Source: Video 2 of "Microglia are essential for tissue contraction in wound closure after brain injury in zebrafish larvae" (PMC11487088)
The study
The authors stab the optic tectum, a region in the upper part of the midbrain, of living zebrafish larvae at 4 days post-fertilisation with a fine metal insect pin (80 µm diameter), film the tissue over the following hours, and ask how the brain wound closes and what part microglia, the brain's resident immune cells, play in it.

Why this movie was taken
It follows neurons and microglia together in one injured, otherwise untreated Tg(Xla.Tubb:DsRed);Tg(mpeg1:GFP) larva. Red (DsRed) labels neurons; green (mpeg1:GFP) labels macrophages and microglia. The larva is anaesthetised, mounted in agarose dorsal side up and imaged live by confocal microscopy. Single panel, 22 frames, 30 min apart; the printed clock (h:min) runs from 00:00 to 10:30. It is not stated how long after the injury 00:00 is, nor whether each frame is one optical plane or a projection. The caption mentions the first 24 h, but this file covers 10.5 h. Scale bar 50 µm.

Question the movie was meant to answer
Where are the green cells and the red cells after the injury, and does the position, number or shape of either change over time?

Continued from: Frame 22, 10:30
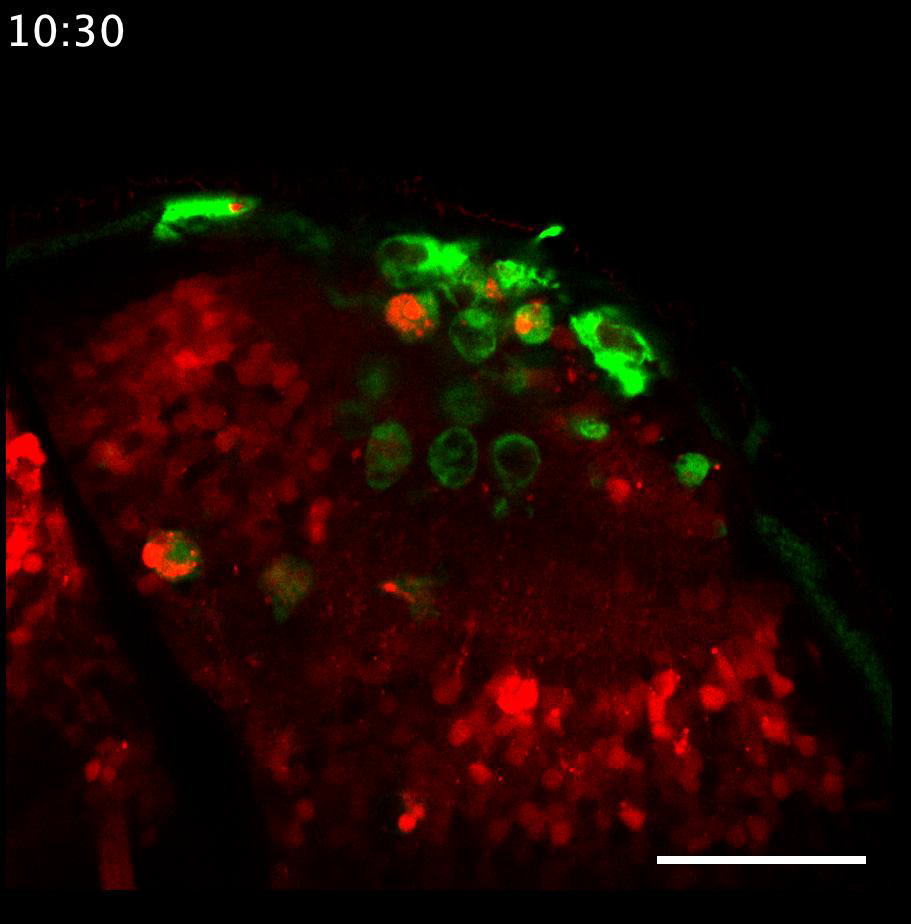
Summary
In the optic tectum, mpeg1 phagocytes clear dead neurons, and injury signals should draw them to damage. At 00:00, a few mpeg1 cells lie along the brain's outer edge, while several compact DsRed-loaded bodies, probably microglia carrying neuronal material, sit deeper. Local groups form at the edge by 02:30 and a tight lateral cluster by 03:30. This loosens into a dozen or so mostly rounded cells by 05:00, and the area they occupy in the outer tectum nearly triples by 06:30. The cells then mostly stay and appear to digest: cavities persist, and one contains dim DsRed at 08:00. Cells still hold bright DsRed cargo at 10:30, so clearance is unfinished. Meanwhile the neuronal tissue deforms slowly. Ventricular-corner neurons shift about 10 µm deeper, mostly in the first 5 h; outer medial neurons move about 11 µm toward the phagocyte zone, mostly after 03:00; and the neuropil beyond moves about 7 µm toward them. The flanks of the phagocyte zone thus approach from 104 to 91 µm. This could be part of repair, but wound closure itself isn't shown.

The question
Partly. The mpeg1 cells change position, apparent number and shape: sparse and compact or elongated at 00:00, grouped at 02:30, numerous and spread inward at 05:00, vacuolated at 08:00, and still concentrated in the outer tectum at 10:30. Neurons stay in their layers and keep their neighbours, but many shift together by 4 to 9 µm, up to about a cell diameter or more; growth or depth drift could contribute. In other injured fish of this study, mpeg1 cells also mass in the outer tectum and tracked neuronal nuclei move by tens of micrometres over 18 h, which makes a repair reading plausible. The film doesn't establish that phagocytes gather at the wound or pull the tissue, because the stab is unmarked, the time since injury is unknown and there is no uninjured control. Cells entering from other depths could also raise the visible number, and GFP cannot separate microglia from other macrophages.

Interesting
1. Phagocytes keep large cavities for hours; one, about 8 to 9 µm wide, lasts from 05:00 to 08:00 with little change in size. It may be a gastrosome, the large compartment with which zebrafish microglia fuse phagosomes (PMC13250125), or an undigested phagosome. The cavity is clear, but its identity is only moderately sure. Lysosomal dyes, a phagosome-membrane reporter and faster volume imaging would test it.

2. Loaded cells move through deeper tissue, apparently crossing about 30 µm between 09:30 and 10:00, while the outer cells stay put. They may be clearing developmental cell death independently of the stab. Confidence is low to moderate, as the cell could instead be the medial phagocyte returning to view. Photoconverting single cells and filming uninjured siblings would help.

3. A stretched mpeg1 cell at the head's surface keeps a DsRed grain at its tip from 08:30 to 10:30, first beside its GFP and finally within it. It may be a skin or meningeal macrophage that ate sensory-axon debris, or a phagocyte exporting brain material. The lasting association makes carriage likely, but its source is uncertain. A microglia-specific marker and photoconverted tectal neurons would distinguish these.

